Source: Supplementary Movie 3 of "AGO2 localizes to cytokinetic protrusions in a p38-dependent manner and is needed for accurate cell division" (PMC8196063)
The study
The authors use immunofluorescence, live imaging, image analysis and cytogenetics in cultured human cells to ask where Argonaute 2 (AGO2), a core protein of the RNA-silencing machinery, is found in thin membrane protrusions, and what it may do there. They sort the tubes that link paired cells into two classes, called open-ended and close-ended.

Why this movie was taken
It is one of two live recordings of the close-ended class; two others show the open-ended class. Cells transiently express AGO2 fused to GFP (green, the only channel; brightness reports the tagged protein). Single panel, laser scanning confocal, 63x objective. Filming began 18 h after transfection; the stated interval is 30 s for 45 min, although the file has 97 frames, which at 30 s would be about 48 min. No clock or scale bar is visible in the first and last frames. The cell line is not stated for this movie; most imaging in the paper uses NTHY ori 3-1 human thyroid cells.

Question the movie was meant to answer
How do AGO2-GFP and the tube linking the two cells behave over time?

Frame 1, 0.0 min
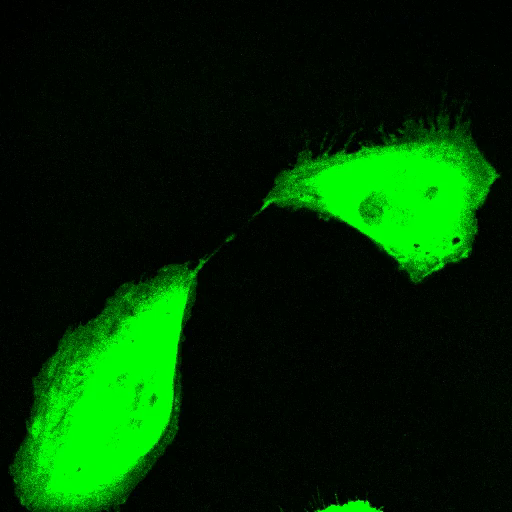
Two well-spread, AGO2-GFP-expressing cells are joined by one thin, straight membrane tube. AGO2 normally binds small RNAs and silences matching mRNAs, mostly in the cytoplasm, and the tagged protein fills both cell bodies and thins out into their flat margins. The bodies are saturated, so expression levels and the nuclear share cannot be read; the dim round patches in the upper cell are probably lobes of an AGO2-poor nucleus, the only parts dim enough to show, although nucleoli are possible. The small sharp holes near its lower edge are probably vesicles that exclude the protein.

The movie's description calls this tube a cytokinetic intercellular bridge, so the two are probably daughter cells that have spread but not yet separated. Such bridges hold microtubules and, near the middle, a dense midbody; the final cut falls beside it, on one or both sides (PMC6174351). That core would make the tube close-ended in effect, unlike an open tube that shares cytoplasm. No midbody or microtubule marker is imaged here.

At present the bridge looks taut, each cell tapering into its end. AGO2-GFP is present along it but uneven, with a swelling near the middle that is probably the midbody, and a much fainter arm toward the upper cell. Fine filopodia or retraction fibres fringe the upper cell's far edge, so its margin is probably being remodelled.

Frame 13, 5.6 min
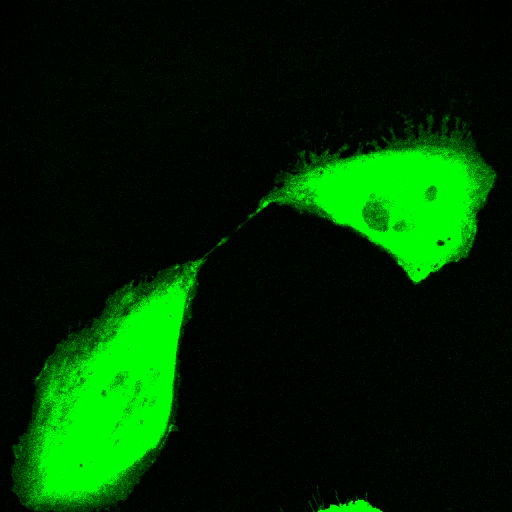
The bridge holds over these minutes while both cells feed into its ends. The lower cell's tapered tip advances a short way along it. The upper cell's end also thickens: AGO2-GFP in the first stretch beside its fixed anchorage nearly doubles, and the bright cone there reaches further down the bridge, so the thin span shortens from both sides. Cytoplasm pushed in from the upper cell or membrane bunching at the anchorage would each do this.

The presumed midbody swelling persists but slides toward the lower cell by about a sixth of the upper arm's length, so it is pulled or pushed rather than fixed. AGO2-GFP shows more continuously along the once-faint upper arm, and by 5.6 min a separate small spot stands on it. This weakens the idea of a fixed gap in that arm, but the midbody remains a possible barrier and no transfer between the cells is shown.

The upper cell is withdrawing its far margin: the thin sheet between the fine processes recedes and the longest ones shorten, leaving stubby fingers. This favours retraction fibres over advancing filopodia. Its lower corner fills with AGO2-GFP as that flat edge probably thickens, and the AGO2-excluding vesicles there shift and regroup, probably by cytoskeletal transport. The dim patches, probably nuclear lobes, stand out more sharply, perhaps because the nucleus or focus moved slightly.

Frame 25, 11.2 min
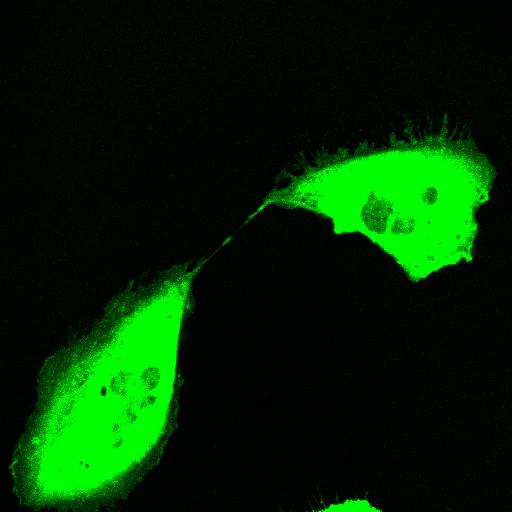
Small AGO2-GFP spots now travel along the bridge's upper arm, always toward the upper cell. One moves at 5.6–6.6 min, one near 8.0–8.4 min and one at 10.3–11.2 min; each covers roughly a quarter of the arm in a minute, then merges into the bright cone at the anchorage. That fits particles carried on microtubules, or small membrane bulges running along the bridge. In other dividing cells, anillin-containing tubules migrate along the bridge and are reabsorbed into one daughter (PMC3909275), although those belong to an earlier stage. The spots are first clear well above the presumed midbody, so they show movement within one arm, not passage from cell to cell.

The lower cell reverses its advance: its tapered tip draws back and the thin lower arm lengthens, yet the bridge does not break. The upper anchorage stays put and the swelling slides slightly back toward it, so the added length probably comes from the lower cell. Bright spots gather at the lower bridge base around 6.6–8.4 min, then fade as the tip narrows; folded membrane is as likely as protein clusters, and none is seen leaving along the bridge.

From about 9.4 min the upper cell pushes a blunt, AGO2-filled bulge from its concave edge, probably by local actin protrusion or blebbing, while its far margin retracts only slowly. The lower cell's dim patches become clearer and its thick region narrows, consistent with a slight focus shift or rounding up.

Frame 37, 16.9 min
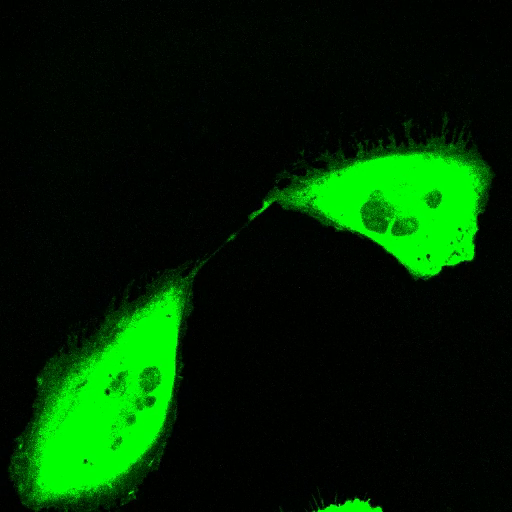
The bridge persists while AGO2-GFP builds up further at its upper end: the stretch beside the upper cell reaches its brightest by about 13 min, at roughly two and a half times the starting signal, and stays thick to 16.9 min. Cytoplasm pushed in from that cell, membrane bunching at the anchorage, or material delivered by the earlier upward-moving spots could each contribute. The presumed midbody swelling shifts slightly toward the upper cell and the arm below it stays thin, so no transfer is shown. At the other end, the lower cell's thick cytoplasm draws back while its thin tip still holds the bridge, and fine processes appear along its outer flank as that margin probably retracts.

The upper cell withdraws its bulge by about 14 min, then briefly extends a thin flap at the same site around 15 min. That recurrence, and a lifetime of several minutes, favour actin-driven protrusion over blebbing. From 14–15 min, AGO2-excluding vesicles multiply in its lower corner; macropinosomes from the ruffling edge are one possibility, though vesicles moving in or into focus would look similar.

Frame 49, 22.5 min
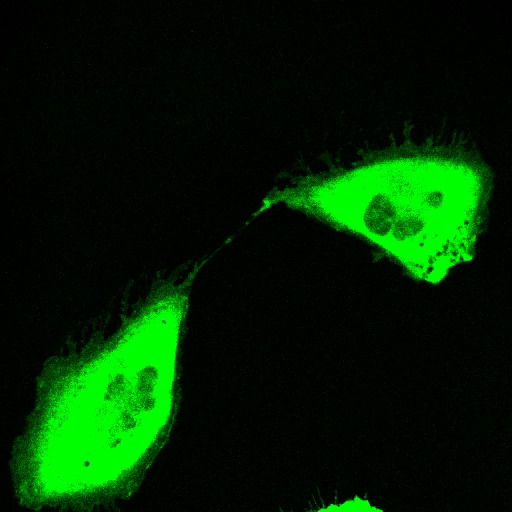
The upper cell fills its lower corner with AGO2-excluding vesicles, while the bridge stays intact at nearly constant length. The vesicles increase gradually, most clearly after about 19.7 min, and cluster just behind the mobile edge, where a blunt tip pushes out and a small new flap appears by 22.5 min. This fits macropinocytosis at a ruffling margin, but no cup is seen closing, so endosomes collecting there remain possible. Both cell interiors look less saturated, so slight focus change or bleaching may also help expose the vesicles.

At the upper bridge end, the elongated AGO2-GFP build-up loses about two fifths of its signal and shortens, so the cone is drawing back into the cell or thinning. At 22.0–22.5 min another small AGO2-GFP spot moves along the upper arm toward that cell, in the same direction as the earlier ones. The presumed midbody swelling slides back toward the lower cell by 19 min and dims, while the arm below it stays thin. AGO2-GFP is therefore mobile on the upper arm, but none is seen passing the swelling.

The lower cell keeps withdrawing its thick cytoplasm from the bridge, leaving a longer dim tip with fine strands at the bridge base. Longer fibres along its outer flank support retraction there, while the attachment holds.

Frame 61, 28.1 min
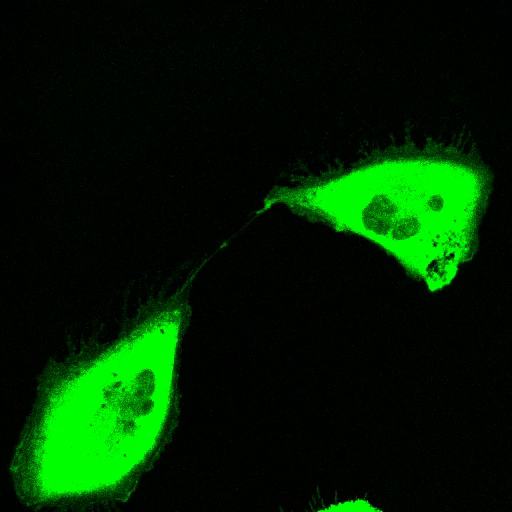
The lower cell keeps pulling its thick cytoplasm away from the bridge, and the bridge lengthens slightly without breaking. As that front recedes, retraction fibres lengthen beside the bridge base and lie almost parallel to it. Part of the bridge's lower end may therefore be drawn out in the same way, as membrane still held while the cell withdraws.

The AGO2-GFP spot on the upper arm reaches the cone of the upper cell by about 23.0 min and is no longer separate, so material on this arm can join that cell. The anchorage itself stays fixed while the cone thins. The presumed midbody swelling moves toward the lower cell until about 26 min, then edges slightly back. Because it follows the retreating side, pulling on the bridge explains this at least as well as transport. AGO2-GFP stays weak in the rest of the bridge, and no passage across the swelling is visible.

The upper cell withdraws its small flap, and from about 25 min larger AGO2-excluding compartments appear at its lower tip, forming an irregular cluster by 28.1 min. Macropinosomes fusing or crowding together would fit, though individual fusions are not resolved and thinning or folding of the tip could contribute.

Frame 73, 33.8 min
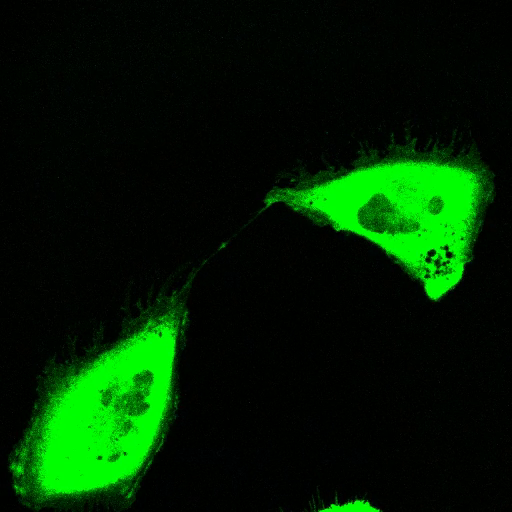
The upper cell resolves its irregular vesicle cluster into rounder, sharper AGO2-excluding compartments and extends the tip beyond them. From about 30 min the tip forms a vesicle-free, AGO2-GFP-filled cap, while the vesicles stay behind it. They look like fluid-filled vacuoles, consistent with macropinosomes enlarging or fusing, but no single fusion can be followed and focus may add to their clarity.

Two dim patches in the same cell gradually join into one outline. Nucleoli can coalesce, but the patches' large size and this joining better suit sections through one lobed, AGO2-poor nucleus.

The bridge stays intact at nearly constant length. Its presumed midbody swelling hardly moves, stays compact and brightens slightly, while the bright cone at the upper anchorage thins almost to the width of the bridge. No AGO2-GFP spot is seen travelling along the bridge in this interval. The lower cell draws its thick cytoplasm back slightly further, leaving a longer dim tip that still holds the bridge. The bridge therefore tolerates withdrawal without supplying much new length. Known bridges carry pulling forces from both daughters, and in HeLa cells that tension delays the final cut (PMC9730121); force is not measured here.

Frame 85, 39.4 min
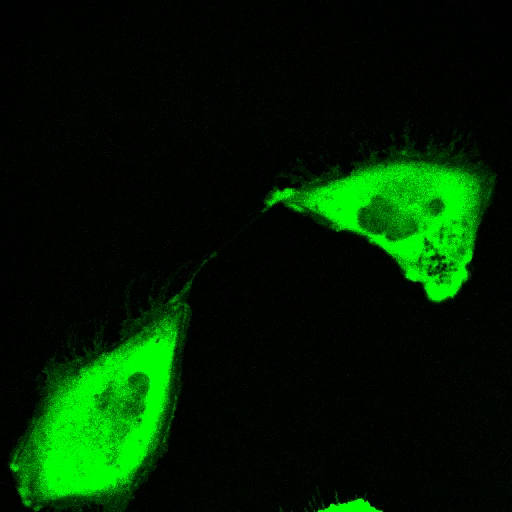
The bridge becomes more asymmetric without visibly breaking. From about 34 min the presumed midbody swelling moves steadily toward the lower cell, the arm on that side thickens with AGO2-GFP, and the upper arm loses more than half of its signal. Since the lower cell's front barely retreats now, withdrawal of that front no longer explains the drift; the lower arm itself is probably shortening and taking the midbody with it. The faint fibres beside the bridge base keep their brightness, so bleaching alone does not explain the fading upper arm, which is probably thinning. Its height may still differ from theirs.

At 36.1–37.0 min one more small AGO2-GFP spot runs along the upper arm toward the upper cell, opposite to the swelling's drift. That arm therefore still supports movement at this point, but the spot is first seen far above the swelling, so transfer between the cells remains unshown. The upper cell's corner beside the anchorage brightens in place.

The upper cell's rounded vacuoles give way to smaller, irregular AGO2-excluding compartments, perhaps by shrinkage or tubulation, while its tip broadens into a blunt cap and a shoulder swells beside it by 38.4 min. A third dim patch appears beside the joined pair and merges with it, strengthening the lobed-nucleus reading. Both cell interiors dim while the corner brightens, so a focus shift, perhaps with bleaching, may contribute to these changes.

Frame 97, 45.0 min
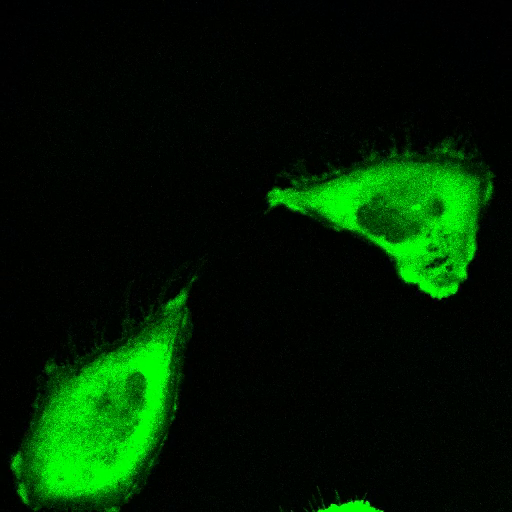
The bridge most likely gives way on the upper side of the presumed midbody, and the lower cell pulls that end in. The upper arm fades from about 40 min to background by about 42 min, leaving a short stub at the upper anchorage. Over the same minutes the swelling rides back at the tip of the lower remnant more than twice as fast as before, so released tension or active shortening is drawing it in. By 45 min the lower cell holds a short, thick, AGO2-filled tip with a fine strand ahead of it. Neighbouring fibres just as faint keep their brightness, so bleaching is not the cause. A thread below detection or out of focus remains possible: in the companion recording of this class the swelling also slides to one cell while a faint thread persists.

If the bridge was cut, this matches one-sided abscission, in which one daughter inherits the midbody (PMC6174351). Rupture under traction, known from other cells (PMC5823655), would look the same here. Two stubs fit a close-ended tube but do not prove a barrier.

The upper cell flattens its blunt cap and fills the neighbouring shoulder, while its vacuoles narrow to slits, probably as they shrink or are squeezed. Its dim patches now form one smooth outline, supporting an AGO2-poor nucleus. A compact AGO2-GFP spot beside it sharpens as the cell interior dims, perhaps an RNA granule or cytoplasm in a nuclear fold.

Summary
Two AGO2-GFP-expressing cells, probably daughters, stay joined by a thin cytokinetic bridge for about 40 min while each remodels its own edges. AGO2-GFP enters the bridge weakly and unevenly, with one compact mid-span swelling that is probably the midbody. The lower cell first advances slightly (to 5.6 min), then withdraws its thick cytoplasm until about 34 min, leaving a dim tip and retraction fibres. The swelling shifts back and forth between the cells until about 26 min, rests until about 34 min, then moves steadily toward the lower cell. AGO2-GFP builds up at the fixed upper anchorage from about 4 min, peaks near 13–17 min and then declines. Small spots repeatedly run along the upper arm toward the upper cell (5.6–11.2, 22.0–23.0 and 36.1–37.0 min). From about 40 min the upper arm fades, and by about 42 min it is untraceable, while the lower remnant, tipped by the swelling, retracts faster. Meanwhile the upper cell retracts its far margin, protrudes from its concave edge and accumulates AGO2-excluding vacuoles (about 14–34 min), which then shrink or are squeezed.

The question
The movie answers this partly. AGO2-GFP occupies the bridge for about 40 min, as a persistent swelling, a changing build-up at the upper end and small spots that all move toward the upper cell. These spots are first clear above the swelling, so AGO2-GFP moves within one arm and joins the upper cell, but none is seen crossing the swelling. The bridge tolerates slow withdrawal, then probably parts on the upper side of the swelling, which the lower cell draws in. This is compatible with a close-ended bridge cut on one side of its midbody (PMC6174351), or ruptured by traction as in some fibroblasts (PMC5823655). No barrier, midbody or scission protein is imaged, and saturated cell bodies would hide any exchange. Faster retraction and the steady brightness of neighbouring fibres favour real separation over bleaching, but a thread below detection or out of focus is not excluded.

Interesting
The spots on the upper arm share one direction and cover roughly a fifth to a quarter of it per minute. They could be AGO2 particles on microtubules, or membrane bulges filled with cytoplasm; tubules that migrate along the bridge into one daughter are known from other cells (PMC3909275). Confidence in the movement is high, in its cause low. A membrane dye, a microtubule marker and a GFP-only control, filmed faster, would decide.

The upper cell forms AGO2-excluding vacuoles behind its mobile tip (clearest at 22.5–33.8 min). Macropinocytosis is my leading guess, with moderate confidence because no cup is seen closing. Fluorescent dextran uptake, with and without the inhibitor EIPA, would test it.

The swelling ends in the lower cell (39.4–45.0 min), suggesting that this daughter inherits the midbody. Confidence is moderate. Markers for the midbody and ESCRT-III, with z-stacks, would show whether it is a midbody, where the cut falls and whether a thread remains.

The dim patches in the upper cell merge into one outline by 45.0 min, and the lower cell's patches also become less separate. This suggests AGO2-poor, lobed or folded nuclei, with fair confidence, although focus drift could create the apparent merging. A DNA stain and unsaturated z-stacks would decide.

